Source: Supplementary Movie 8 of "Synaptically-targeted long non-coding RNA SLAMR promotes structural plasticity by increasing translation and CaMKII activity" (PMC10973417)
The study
The authors examine a mouse long non-coding RNA, SLAMR, and test its localization, its partners and its role in neurons and memory. Here they film cultured rat hippocampal neurons, 15 days in vitro, expressing SLAMR tagged with MS2 RNA loops together with a fluorescent MS2 coat protein (MCP) that binds the loops.

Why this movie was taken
To compare intact SLAMR with two versions lacking part of the sequence, alongside a spine marker. Three dendrites are stacked, as labelled: top, MS2-SLAMR (full length); middle, MS2-SLAMRΔ92-289 (nucleotides 92-289 deleted); bottom, MS2-SLAMRΔ898-1130 (nucleotides 898-1130 deleted). Green: the MS2/MCP RNA reporter. Red: PSD95-mCherry, labelling dendritic spines. Spinning disc confocal; the methods give about 1 frame per second for 5 min per neuron. Playback is 30x real time. Each dendrite shown is 100 µm long. No clock or scale bar is seen in the frames shown.

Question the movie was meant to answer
How do the green RNA granules behave along the dendrite and relative to the red spine marker, and does this differ among the three constructs?

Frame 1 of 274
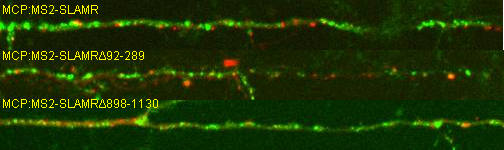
These are dendrites of cultured hippocampal neurons that carry SLAMR as RNA-protein granules, each visible because MCP binds the MS2 loops on the transcript. Dendritic RNAs generally travel this way: proteins package the RNA, and kinesins and dynein pull the granules along microtubules of mixed polarity, so runs can go either way, broken by long pauses. Some granules are held near synapses, whose postsynaptic scaffold is marked here by PSD95-mCherry. Deleting nucleotides 92-289 or 898-1130 tests whether either stretch is needed for motor coupling or for docking near spines, probably by binding particular proteins.

At the start, all three RNAs are already out in the dendrite, so neither deletion abolishes dendritic entry. Full-length SLAMR forms bright, closely packed clusters, some entering a side branch; the distal gap may be where the dendrite leaves focus. The Δ92-289 granules are sparser, especially distally, while the Δ898-1130 reporter lies more continuously along the shaft, perhaps with more unbound MCP. These differences could reflect expression level in single cells. PSD95 puncta are scattered along the shafts, some touching or overlapping MCP clusters, but at this resolution overlap does not prove that RNA is inside a spine. Which granules are moving cannot yet be judged.

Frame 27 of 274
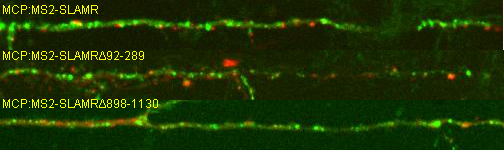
Motors are already carrying a few SLAMR granules over these roughly 26 seconds, while most stay paused or anchored. The clearest runner is in the Δ898-1130 neuron: a granule in the distal shaft moves away from the fork at about 0.3 µm/s, slips past the largest distal MCP cluster without joining it, and stops just beyond, about 7 µm from where it began. In the trunk of the same neuron, a fainter granule covers about 5 µm toward the fork at nearly 1 µm/s, and a second sets off distally. Steady directed travel that then stops abruptly fits microtubule motors giving way to a dock, so this deletion does not abolish motor coupling.

In the full-length neuron, crowded granules make runs harder to isolate, but a small punctum in the proximal shaft probably moves several µm distally and then turns back. A bright particle beside the out-of-focus stretch shifts about 1.5 µm proximally into its neighbouring cluster. The Δ92-289 granules hold their spacing. Prominent clusters and PSD95 scaffolds keep their places in all three dendrites, and the full-length RNA overlapping a large proximal PSD95 punctum stays with it.

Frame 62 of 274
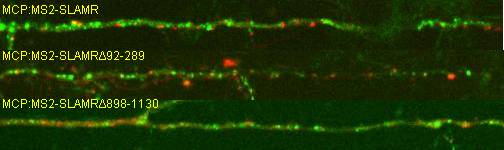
Full-length SLAMR is carried toward the proximal dendrite by fast runs in this interval, while the large clusters stay anchored. One granule in the proximal shaft runs proximally at about 1 µm/s, passes a PSD95 scaffold, stops for about 14 s in a dim gap just beyond it, then runs another 4 µm or so. A second starts in the middle of the dendrite and covers roughly 36 µm in about 22 s, near 1.6 µm/s, passing several PSD95 scaffolds and RNA clusters before it slows near the same site. Speed, straightness and a stop-and-go pattern together indicate microtubule motors, since diffusion would not carry a granule this far in one direction.

Δ898-1130 RNA also travels: beyond the fork a granule runs about 18 µm proximally at around 0.6 µm/s, and another moves distally along the trunk. The granule that ran past the large distal cluster earlier stays parked where it stopped. In the Δ92-289 neuron, two neighbouring puncta draw together, but no long run is visible. Motility is therefore not unique to full-length SLAMR, and runs past PSD95 show that meeting a scaffold does not force a granule to dock.

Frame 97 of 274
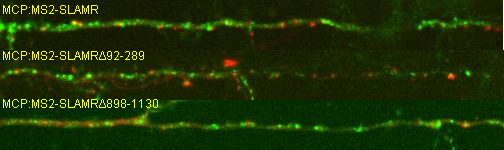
Granules carrying all three RNAs make directed runs in this interval, in both directions, as expected on the mixed-polarity microtubules of dendrites. A Δ92-289 granule in the distal dendrite runs about 5 µm distally at roughly 0.5 µm/s and reaches the large PSD95 scaffold there. MCP signal over that scaffold rises by about a third and is still raised at the end, so this is a captured arrival at a synaptic marker, though a shaft dock beside the spine would look the same.

Two Δ898-1130 granules move in opposite directions. The one that ran proximally earlier reverses and goes distally about 8 µm at about 0.3 µm/s. Farther out, a granule moves about 5 µm proximally and then pauses at a small resident cluster. The granule parked beyond the large distal cluster begins to move only at the end.

In the full-length neuron, two small granules leave the proximal cluster in turn and cross the 3-4 µm gap distally to the next PSD95 scaffold, each within a few seconds. The prominent clusters stay anchored meanwhile, so a small mobile pool moves between held RNA.

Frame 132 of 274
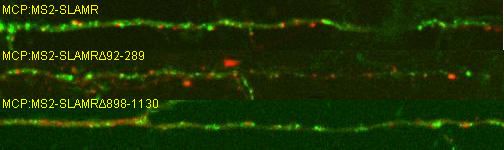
Granules dock at and leave PSD95 scaffolds in the two deletion neurons, while most RNA in all three dendrites stays anchored. The Δ898-1130 granule parked beyond the large distal cluster since the first half minute runs about 4 µm distally at around 0.2 µm/s, passes over a PSD95 scaffold and stops about 1 µm beyond its centre, where it remains. Another Δ898-1130 granule leaves its pause and resumes moving proximally, about 8 µm over 30 s, until it merges with a resident cluster. Movement that restarts in the old direction after more than ten seconds suggests the motors stayed attached, or re-engaged, during the pause.

The Δ92-289 granule at the large distal PSD95 scaffold leaves after about 10 s there, backs off about 1.6 µm proximally and fades, so contact with a scaffold can be brief. Near another large scaffold in the same neuron, a granule shifts almost 2 µm distally over about 10 s and stays close to its new site.

The full-length clusters largely keep their places, with short hops between them. Signal at the Δ898-1130 fork flickers without a clear net change. Neither deletion prevents transport or docking near PSD95.

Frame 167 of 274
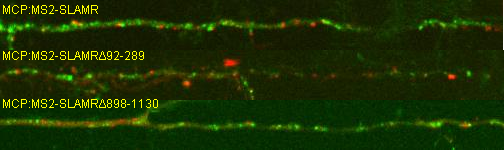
A full-length SLAMR granule divides while most RNA stays anchored. Just distal to the proximal side branch, the bright granule stretches into a rod toward the branch for a few seconds, then resolves into two: a dimmer granule at the old site and a small one about 1.6 µm nearer the branch, which stays there. Part of the RNA was probably pulled out by a motor and re-docked close by. Clustered transcripts can therefore separate, though two touching granules parting would look the same.

Other full-length granules run distally at about 1.1 µm/s, one over 6-7 µm in the middle of the dendrite and one over about 16 µm farther out, toward the out-of-focus stretch; the second blurs midway, so it may be more than one granule.

In the Δ898-1130 neuron, a granule beyond the fork begins a steady distal creep of about 0.25 µm/s, covering some 6 µm by the end. It may be the granule that ran proximally before, now reversed, or another arriving from the proximal side. The one docked beside the distal PSD95 scaffold edges about half a micron back toward it. The Δ92-289 bar keeps its bright distal end and its spacing from PSD95.

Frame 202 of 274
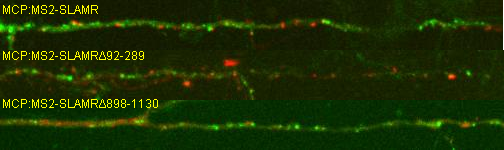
A Δ92-289 granule now makes a long distal run, showing that nucleotides 92-289 are not required for fast transport. It travels along the proximal dendrite at around 1 µm/s on average, pauses a few seconds at a resident cluster, then goes on, covering roughly 30 µm in 30 s and passing bright granules that stay fixed. Moving and held RNA thus share the same shaft, so the held granules are not stuck because the tracks are unusable. Farther out, a fainter Δ92-289 granule makes a short distal move and stops.

The Δ898-1130 granule docked beside the distal PSD95 scaffold steps about 1.4 µm away from it in some 10 s and holds again just distal to it, so it is released and re-tethered locally rather than lost. The slow distal creep in the same neuron continues at about 0.2 µm/s.

Full-length SLAMR at the proximal side branch and beside the nearby PSD95 scaffold stays put. The main granules have now held for more than three minutes, which suggests tethering or trapping. Several Δ92-289 granules dim together, more like bleaching or focus than release.

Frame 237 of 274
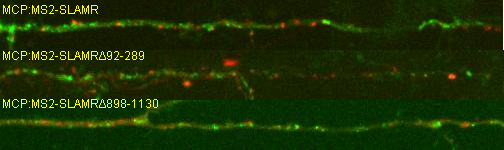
The Δ92-289 granule that was running distally turns off the shaft into a thin side process beneath the large PSD95 scaffold. It brightens the junction as it passes, then moves about 4.5 µm into the process at roughly 0.75 µm/s, pauses for a few seconds beside RNA already held there, and fades. RNA lacking nucleotides 92-289 can thus be delivered past a branch point. Just distal to this junction, another granule moves about 5 µm back proximally.

Full-length SLAMR moves fast and in both directions. One granule crosses about 16 µm of proximal shaft distally near 2 µm/s. Another runs distally about 22 µm at 1.6 µm/s from the middle of the dendrite into the out-of-focus stretch, while near the distal end a bright granule runs proximally at about 1 µm/s. Opposite runs are expected where kinesin and dynein act on microtubules of mixed polarity.

The Δ898-1130 granule beyond the fork keeps creeping distally at about 0.2 µm/s, through resident RNA, and the one beside the distal PSD95 scaffold stays docked. The prominent granules of all three constructs remain anchored throughout.

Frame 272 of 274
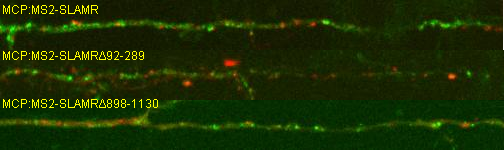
Transport continues in two of the neurons to the end of the recording, against a background of anchored RNA. In the distal full-length dendrite, the granule running proximally stops at the edge of the in-focus segment, and about 3 s later a granule runs distally from there, about 9 µm at 1.1 µm/s. It may be the same one reversing, or one arriving from the out-of-focus stretch. A bright granule then creeps about 3 µm distally in some 20 s, so fast and slow movement occur in the same stretch of shaft.

The slow Δ898-1130 granule moves about 5 µm farther distally, bringing its track to some 23 µm in just over two minutes. In the trunk, another moves about 6 µm toward the fork at around 0.45 µm/s. The one beside the distal PSD95 scaffold keeps its dock. The Δ92-289 neuron shows no further long run, and its bar keeps its distal end while the proximal part weakens.

Neither deleted stretch is needed for dendritic entry, directed transport or lasting retention, which probably rely on other sequences or on general machinery. Whether either changes how often granules move needs many cells.

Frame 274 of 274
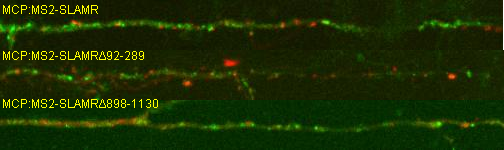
SLAMR barely redistributes in the last two seconds, and in all three neurons the main granules keep their places beside the PSD95 scaffolds. A fast run at around 1 µm/s would have carried a granule about 2 µm, enough to see, so the bright granules were paused or held. The slow Δ898-1130 granule beyond the fork has moved only a few tenths of a micron, as its pace of about 0.2 µm/s predicts, so two seconds is too short to separate a creeping granule from a held one.

Brightness flickers from one second to the next at many sites, so a single brightening or loss is weak evidence of arrival or departure. The runs followed over many successive seconds earlier do not depend on such flicker and show a real mobile pool with each RNA. The prominent granules end within about half a micron of where they began, so lasting retention and directed transport coexist in these dendrites. Whether either deletion changes how often granules move or dock cannot be judged from one dendrite each.

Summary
Hippocampal dendrites hold RNA in RNA-protein granules, which kinesins and dynein pull along microtubules in runs broken by pauses. Here two states coexist. All three SLAMR forms were already along the dendrite at 0 s, and over about 273 s (about 1 frame/s) the prominent granules tested stayed within about half a micron of their starting sites, which suggests tethering or confinement. Between them, a smaller mobile pool ran in both directions.

Full-length granules ran at about 1-2 µm/s, for example some 36 µm proximally at about 27-49 s and 22 µm distally at about 222-236 s. A Δ92-289 granule ran about 40 µm distally at about 170-210 s and then entered a side process. Δ898-1130 granules mostly moved at 0.2-0.6 µm/s, and one crept about 23 µm distally from about 141 s to the end. In the paper's control movie, MCP alone shows neither granules nor runs, so the runs here report tagged RNA. MCP signal dimmed gradually in all three dendrites, probably mainly through bleaching or focus drift.

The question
Granules are mostly stationary, with occasional directed runs, pauses and reversals, in all three dendrites. In other neurons, about half of MS2-tagged granules were stationary over 1 min (PMC6639396), and most β-actin RNA particles were stationary in unstimulated neurons (PMC10946522). Relative to PSD95, some granules ran past scaffolds, some stayed beside them, and a few arrived or left: a Δ92-289 granule stayed at a scaffold for about 10 s, and a Δ898-1130 granule docked beside one for over 2.5 min. Moving granules also leave a fainter trace in the PSD95 channel, so overlap of small puncta is partly crosstalk and does not prove RNA inside a spine.

Neither deletion abolished dendritic entry, transport or docking near PSD95. The Δ898-1130 runs were slower here, but in the companion movies this RNA reaches about 1 µm/s, so the slow pace is not a fixed property. In companion Movies 6 and 7, full-length dendrites showed more moving tracks than either mutant, a difference not evident for Δ898-1130 here. One dendrite per construct cannot separate sequence from expression level, granule crowding or free MCP, so run frequency, speed and docking rate remain unanswered.

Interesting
1. A granule passed a PSD95 scaffold and lodged just beyond it. The Δ898-1130 granule moved over the scaffold at about 100-112 s, stopped 1-1.6 µm past its centre, stepped back and out once, and stayed to the end. The arrival and residence are fairly certain; capture by a synapse is a guess, since a shaft anchor would look the same. Test: co-image ER, mitochondria and a spine fill, and disrupt actin.

2. A full-length granule split. At about 133-138 s it stretched into a rod and left two granules about 1.6 µm apart. This may be RNA unpacking, or two touching granules parting. Confidence is moderate. Test: label two transcripts and count molecules before and after splitting.

3. A granule took a side process. The Δ92-289 runner left the shaft at about 208 s, moved about 4.5 µm into the process and faded beside RNA held there. The turn is fairly certain; whether branch choice is selective or chance is unknown. Test: track many granules through branch points with a volume marker, and compare with an unrelated MS2 RNA.

